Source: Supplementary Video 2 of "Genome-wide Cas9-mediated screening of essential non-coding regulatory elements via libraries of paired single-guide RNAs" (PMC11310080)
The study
The authors use pairs of CRISPR guide RNAs to delete non-coding regulatory elements from the genome of human cells and test what the elements do. One of these, the ultra-conserved element PAX6_Tarzan, is deleted in human embryonic stem cells, which are then put through cardiomyocyte differentiation alongside the unedited parental cells.

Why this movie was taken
It shows the unedited parental line (NKX2-5 eGFP/w, called WT), as the reference for the movies of the deletion cells. The caption does not give the stage; the text places the movies after cardiomyocyte differentiation. The line carries eGFP as a reporter of the cardiac marker gene NKX2-5, but this movie is brightfield only, so no fluorescence is seen; the GFP channel is in Video 1 (whether it is the same field is not stated). Single panel, 316 frames. Frame interval, duration and scale are not stated.

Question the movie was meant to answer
Does the unedited culture show any contractile movement, and if so, where and with what timing?

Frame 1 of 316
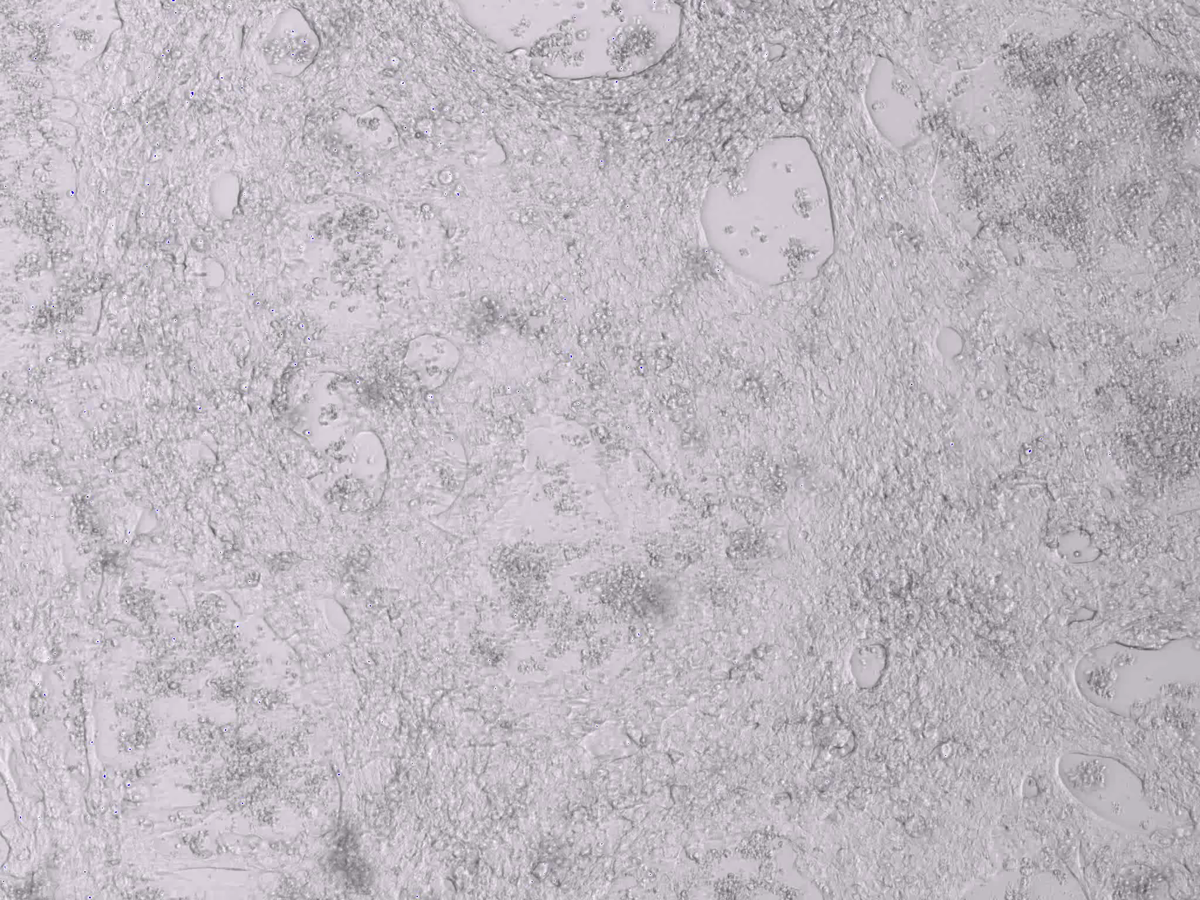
The unedited human embryonic stem cells have, after differentiation, formed a nearly continuous multilayered sheet, which probably mixes cardiomyocytes with stromal and other non-muscle cells. In the densest regions the cells are packed into textured, partly aligned tracts. Elsewhere the sheet thins, and it pulls back around smooth-edged gaps, the largest near the upper margin, whose taut, curved rims suggest a layer under tension. Clusters of small, rounded, dark cells lie in these gaps and over the sheet; they are probably dead or shed cells, common in such differentiations.

In cardiomyocytes generally, an action potential opens L-type calcium channels, the entering calcium releases more from the sarcoplasmic reticulum, and sarcomeres shorten until calcium is pumped away. Stem-cell-derived cardiomyocytes often fire spontaneously, and gap junctions pass the excitation on, so coupled cells twitch together and drag passive neighbours with them. NKX2-5 marks cardiac commitment, but brightfield cannot show which cells express it here.

The movie asks whether this parental sheet beats, and where and how regularly, as the reference for PAX6_Tarzan deletion cells. One still cannot separate resting from contracting tissue; the gap rims and attached cell clusters will serve as natural markers of any pull.

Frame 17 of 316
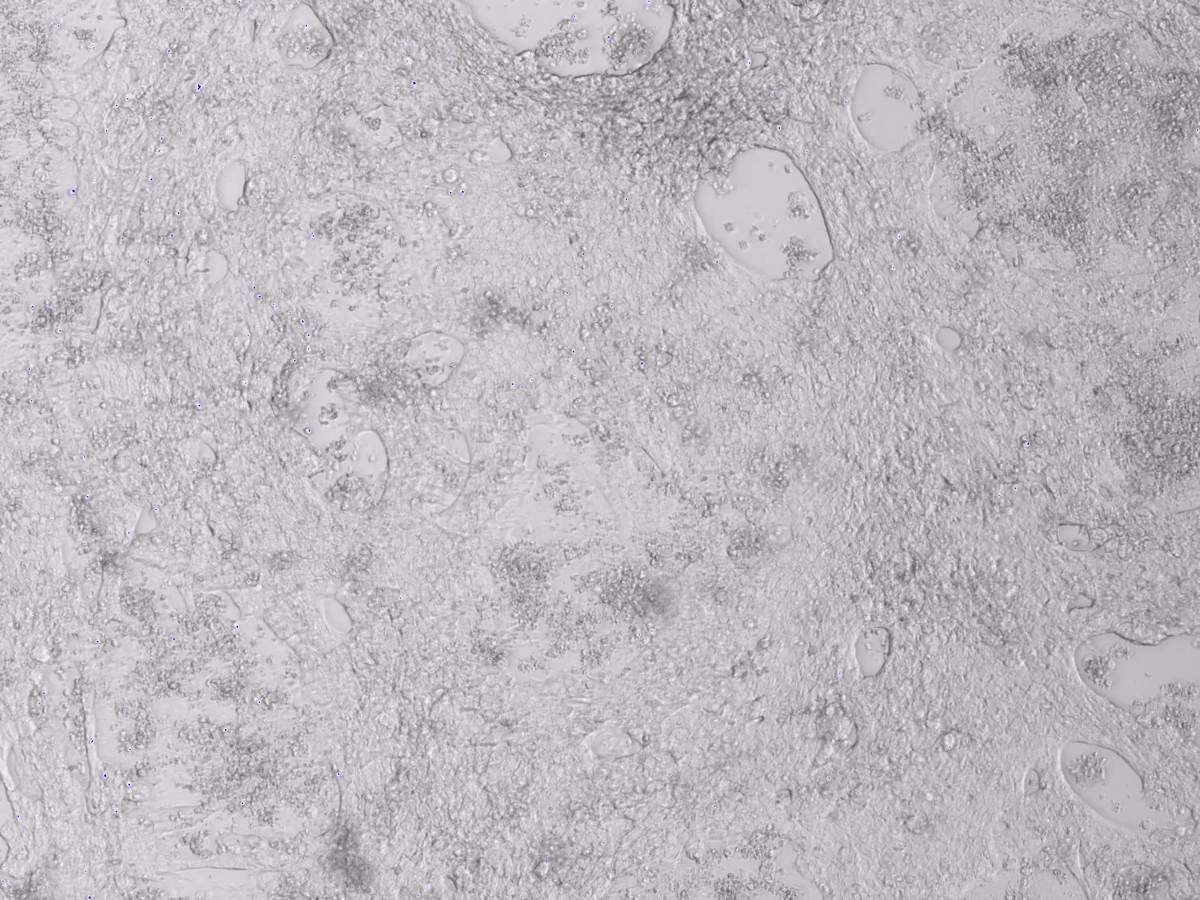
The parental sheet is part-way through what looks like a contraction, and the pull changes direction within this interval. For the first few frames tissue still slides toward the upper margin, where the strip between the largest gap and the notched gap's neighbour is tightly packed. From about frames 5–9 the movement turns. The dense tract between the largest gap and the notched gap packs and darkens, the notched gap's upper rim skews toward it, the neighbouring gap widens, and small gaps on the far flank are drawn in.

The near flank joins in. Its small round gap rises until about frame 9 and then drops back, while the small gap farther down keeps rising, so the tissue between them is being squeezed. The far lower-left tissue does not measurably move, so this is tissue deformation, not stage drift; small cells lying free inside the notched gap shift far less than its rim.

Cardiomyocytes are probably shortening in turn, coupled through gap junctions, and stretching softer tissue around them. Without a full relaxation or a known frame interval, rhythm cannot yet be judged.

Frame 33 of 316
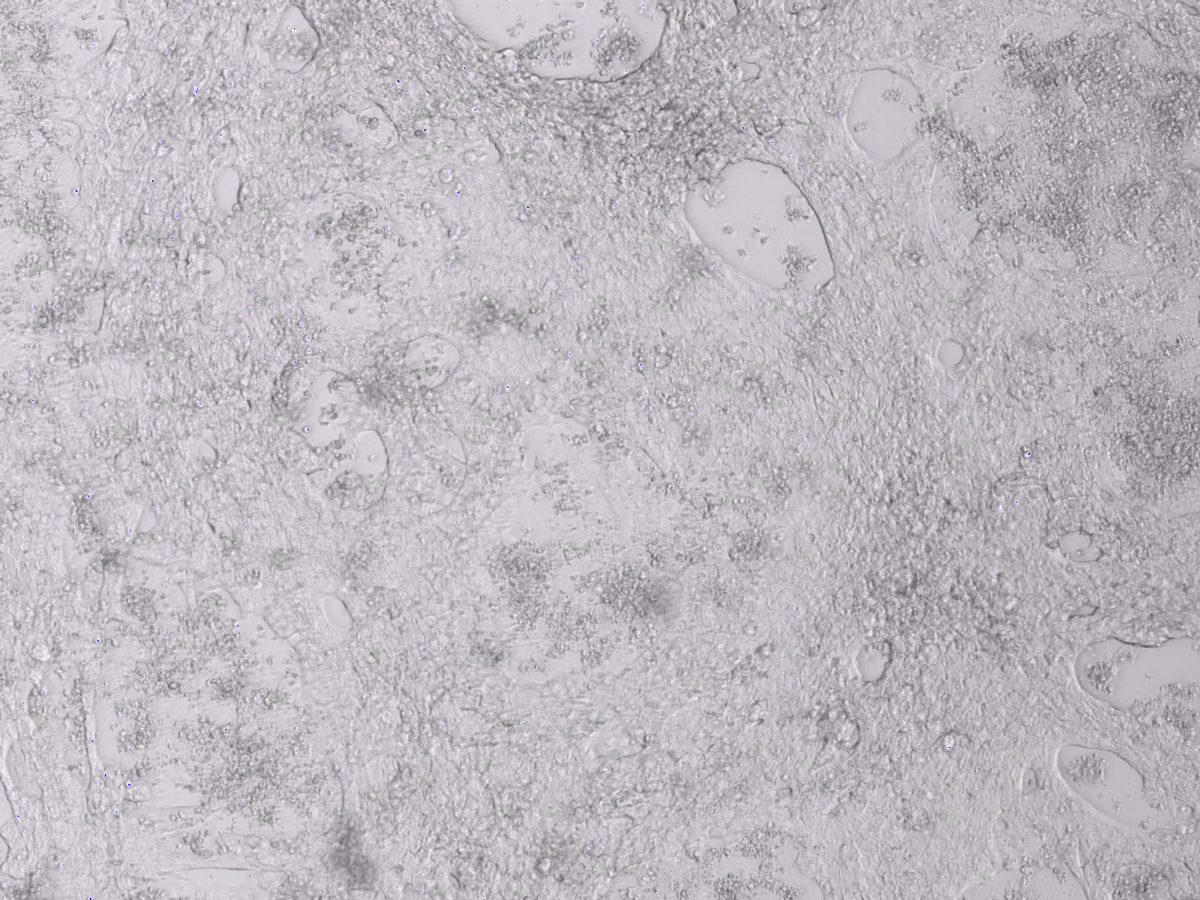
The upper sheet is now relaxing, while the near flank contracts after it. The packed upper tract loosens and lightens, the notched gap's upper rim and the cell clusters lying near it return toward their earlier positions, and the neighbouring gap stays wide. Such return is expected when calcium is pumped back into stores, cross-bridges detach and the stretched matrix and neighbouring cells recoil. It makes a contraction the better reading of the earlier pull, and weakens slow one-way actomyosin tightening. The return is slowing by frame 33 but is not finished.

As the upper tract lets go, tissue lower on the near flank darkens and packs. Until about frame 22 the round gap above it descends while the small gap below it rises, so tissue converges from both sides. Recoil alone would hardly do that, so cardiomyocytes here are probably shortening themselves, later than those above; both gaps then move down as this tissue also releases. The far-flank gaps turn back too, those nearest the upper margin first and lower ones by about 23–27.

The far lower-left tissue again does not move. One pull and release does not establish a rhythm.

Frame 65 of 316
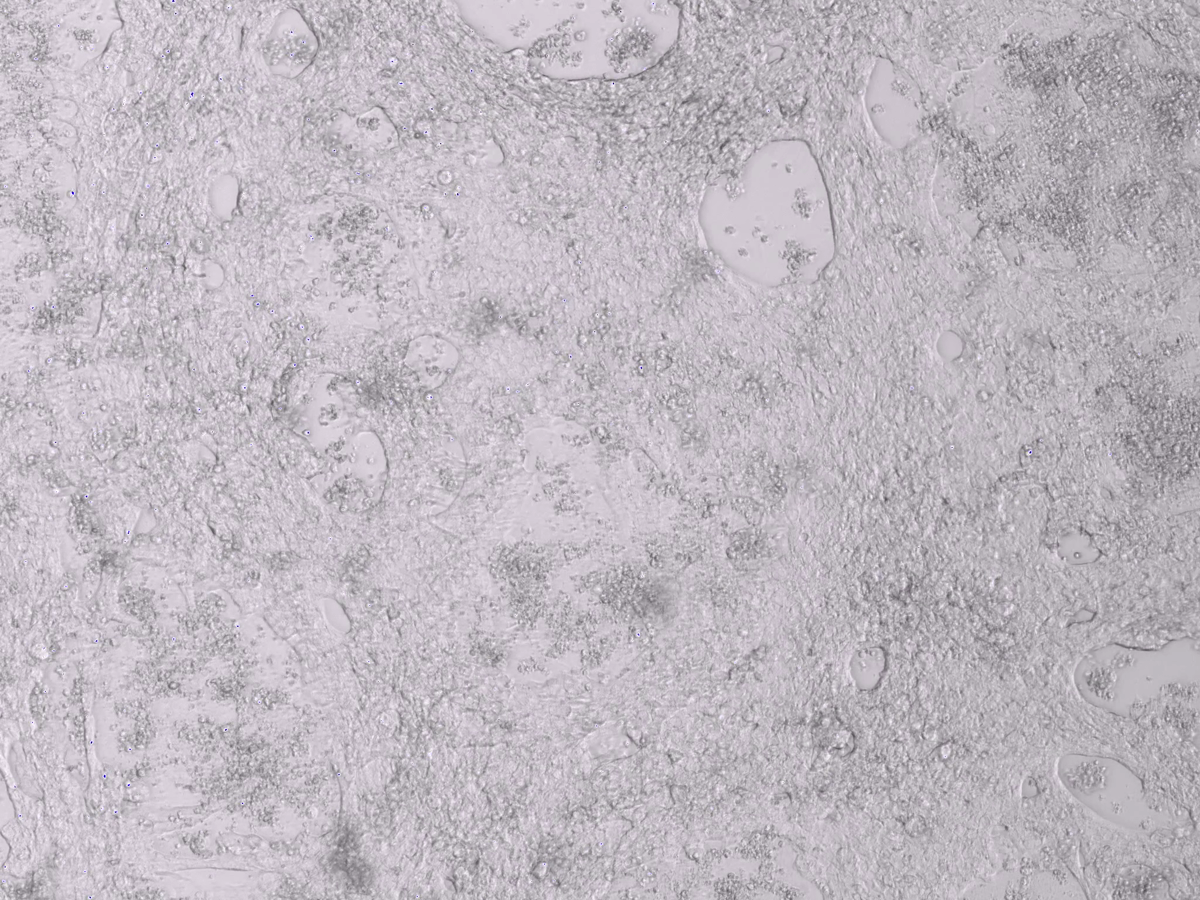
The sheet finishes relaxing, rests briefly, then begins a second pull. Tissue keeps settling until about frame 43–46, lies almost still to about 53, then creeps toward the upper margin and moves quickly from about 58. A pause of this kind is expected while cardiomyocytes sit between activations with calcium low.

The contraction starts inside the field. The strip near the upper margin, between the largest gap and the notched gap's neighbour, packs and coarsens by about 62, so cardiomyocytes there are probably the first to shorten visibly; an earlier start just beyond the margin remains possible. Tissue converges on this strip from both sides: the notched gap's upper rim slides toward it, the neighbouring gap narrows, and the upper tract is drawn along the sheet. The tract's nearest end is already packing by 65, while its far end is still spread and lightened, as expected of tissue stretched before it contracts. The clusters in the notched gap are carried part of the way with the rim.

Motion, pause and renewed motion favour intermittent beating over steady tension, but regularity remains untested. The lower-left tissue does not move.

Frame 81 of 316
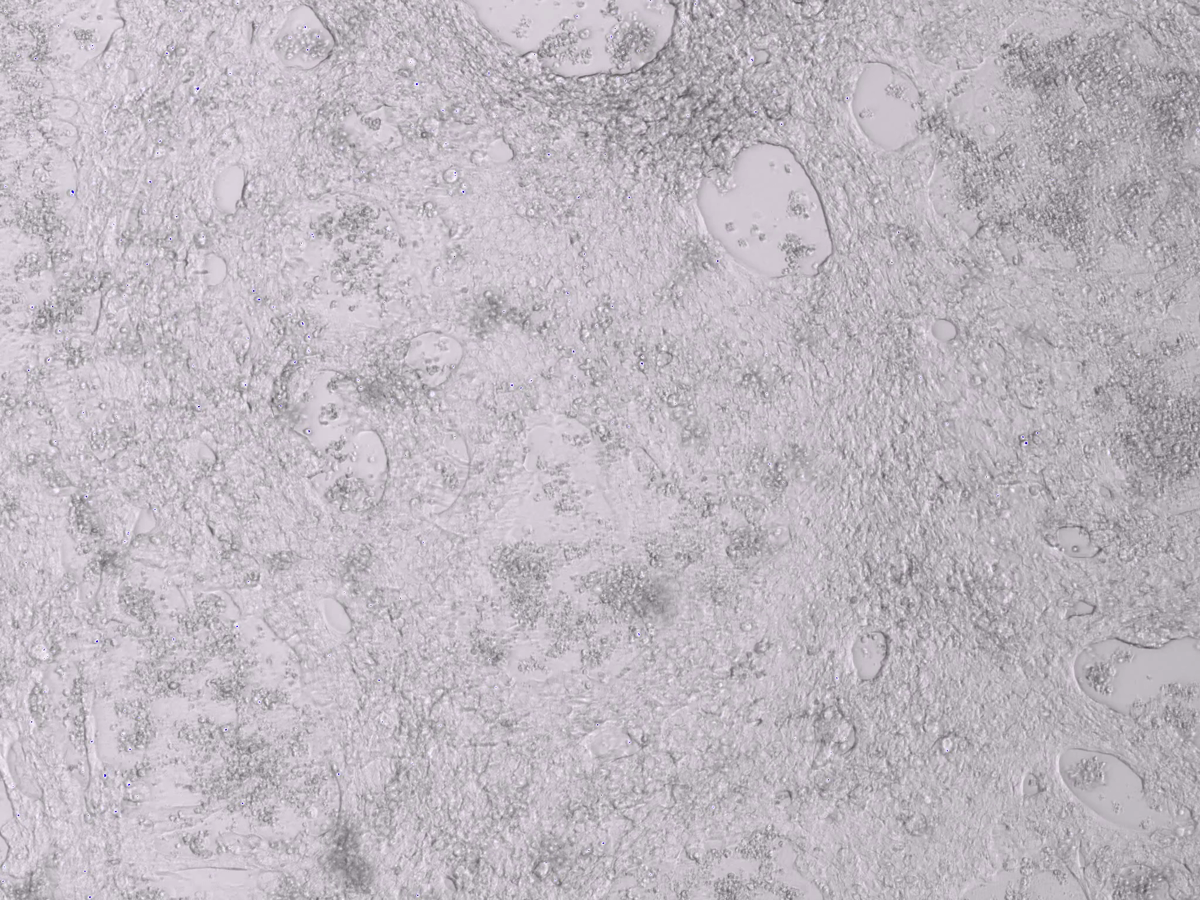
The contraction has spread from the upper margin into the dense upper tract, which is now probably shortening actively. The tract's end nearest the upper margin packs first, its middle by about frames 65–69 and its far end by about 74. Small gaps on both flanks move toward it, and passive recoil would hardly draw in tissue from so many sides.

The same front also runs down the near flank. The strip between the notched gap and its neighbour tightens by about 68–70 and the tissue below it by about 76, so the flank is reached at about the same time as the tract, not through it. The notched gap's upper rim turns back from the upper margin at about 70–73 and skews toward the tract, and the neighbouring gap widens, mostly after 73. The round gap has nearly finished rising by 73.

This fits activation leaving the upper margin and spreading both ways through coupled cardiomyocytes, each stretch of tissue pulled first and then shortening; brightfield cannot trace the excitation itself. The pattern recurs about 66–68 frames after the first beat, supporting repeated beating, though one repeat cannot establish regularity. The lower-left tissue does not move.

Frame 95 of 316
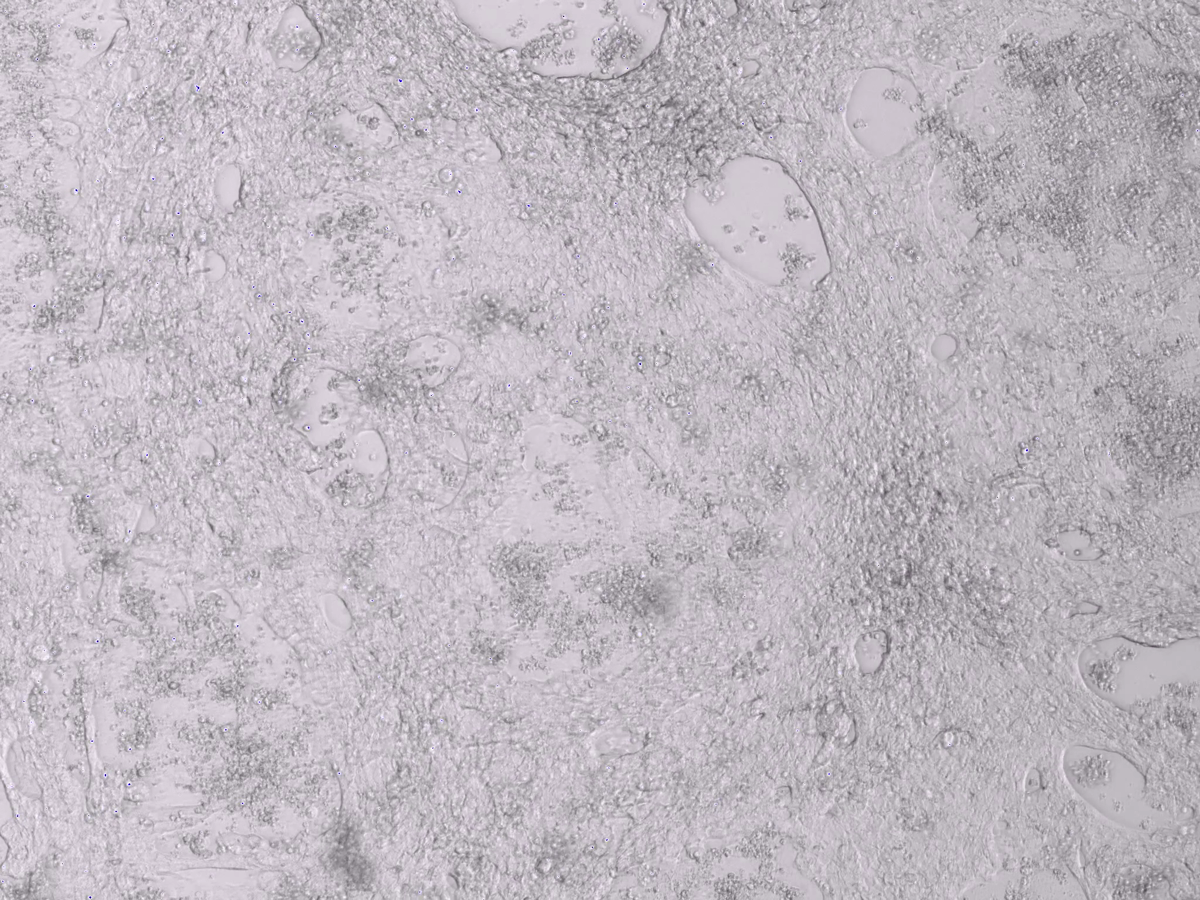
The contraction is travelling on down both sides of the sheet while the upper margin and upper tract let go. Tissue on the near flank packs and darkens from about frames 80–83, its lower part by 86–90, and it keeps tightening to about 95. The round gap above it descends while the small gap just below rises until about 92, so tissue converges from both ends. That favours a later-activated group of cardiomyocytes actively shortening, although recoil of the upper tract probably adds to the downward movement.

On the far flank the gaps stop moving toward the tract in order, those nearest the upper margin at about 83 and lower ones by about 89–94. The front therefore seems to travel down that side as well, with smaller movement.

The notched gap's upper rim slides back as the tract loosens. Gaps near the far-right margin begin to shift outward from about 88, probably drawn by tissue at or beyond that edge.

The near flank packed about 68–70 frames earlier in the first beat, so the order within a beat appears to repeat. The sequence fits excitation spreading through coupled cardiomyocytes, though no calcium or voltage signal confirms it. The lower-left tissue remains still.

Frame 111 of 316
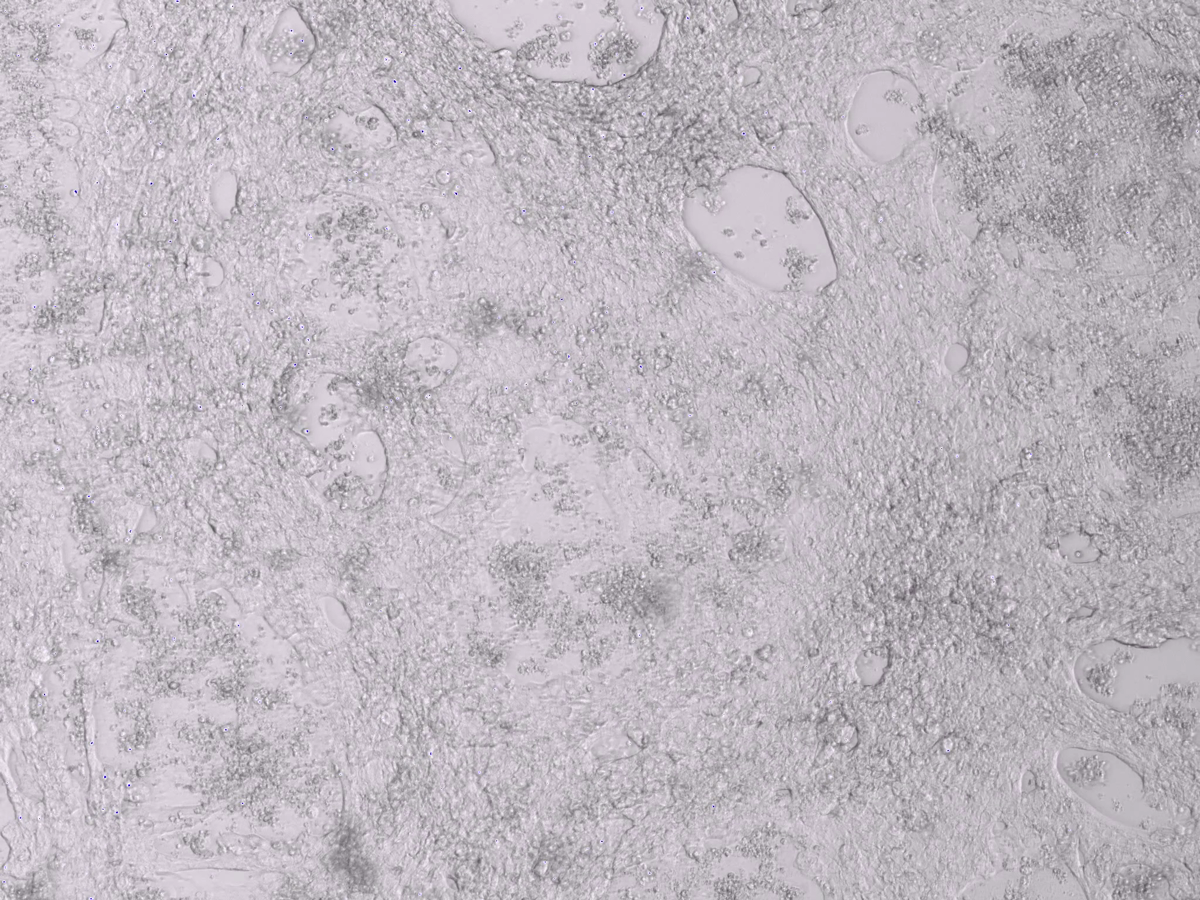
The sheet is now relaxing as a whole, with the contraction leaving the near flank last. The packed tissue there is tightest at about frames 93–95 and begins to loosen along its upper part by about 98, while its lower part stays compact longer and has spread and lightened by 111. Calcium removal and cross-bridge detachment probably follow the same order as activation.

The small gap just below, which this tissue had drawn upward, moves steadily away as it lets go, further support for active shortening here, with some recoil from the upper tract. The notched gap's upper rim and the flank's round gap keep returning, mostly before 103, then slow as elastic tension runs down. The far-right gaps, displaced slightly outward until about 96, drift back over the same frames.

Only slight settling remains by 111, approaching a second quiet phase. The first two beats are about 66–70 frames apart, so if the rhythm holds, fast movement should resume near frame 124–128. The lower-left tissue remains still.

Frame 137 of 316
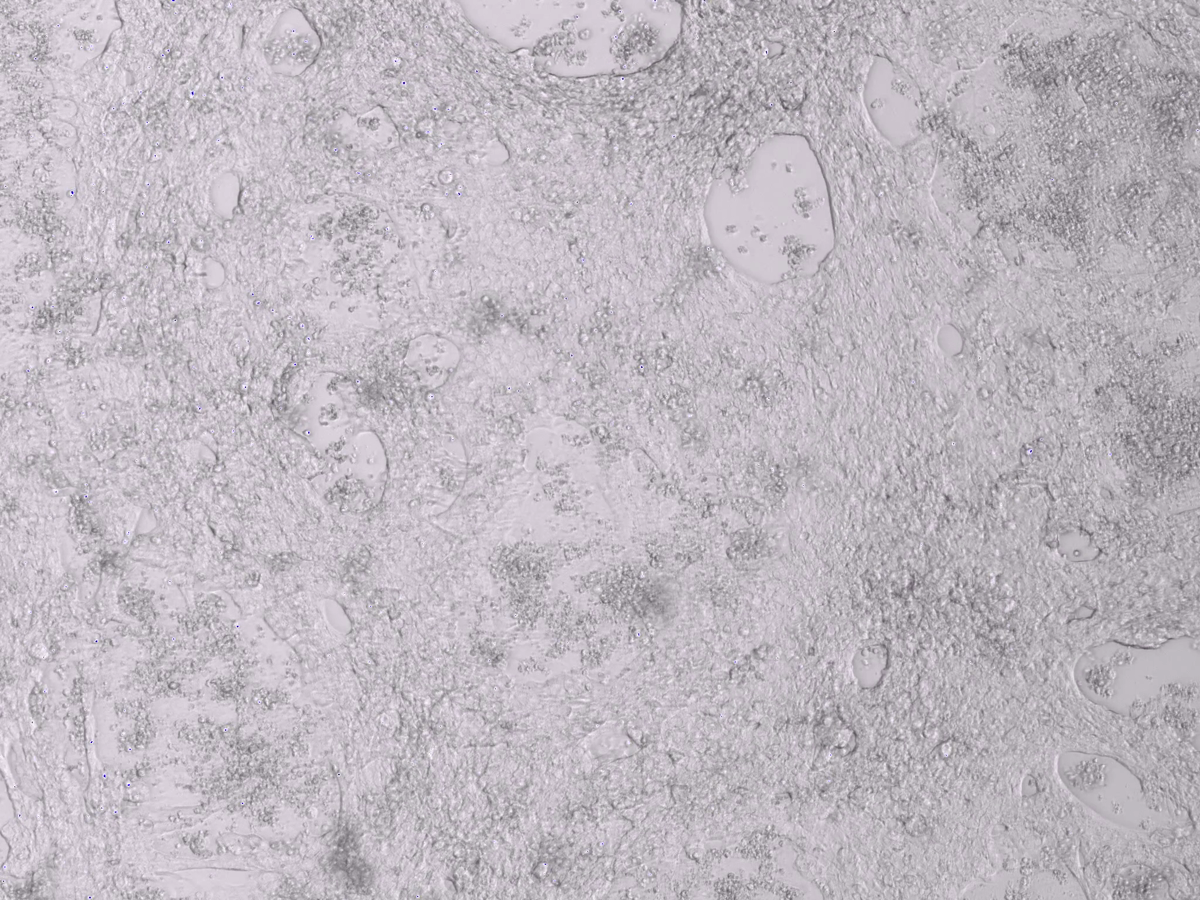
The sheet has rested and begun a third pull, on the timing of the earlier cycle. Tissue is almost still from 111 to about 118, creeps toward the upper margin, then moves quickly from about 126–128. The previous fast movement began near 58, so the onsets lie about 68 frames apart. This favours a regular pacemaker rhythm over sporadic twitching, although the frame rate is unknown.

The starting place also repeats. The strip near the upper margin, between the largest gap and the notched gap's neighbour, packs by about 130–133. The notched gap's upper rim slides toward it, carrying the clusters near it part of the way, and the neighbouring gap narrows. Cardiomyocytes in or near this strip therefore probably fire first again, suggesting one stable initiation site.

The upper tract shows both phases at once: its end nearest the strip is already packed by 137, while its far end is still spread and lightened and a small gap has opened beside it, as expected of tissue under stretch. The near flank's round gap is rising as the strip beside the notched gap tightens. The lower-left tissue does not move.

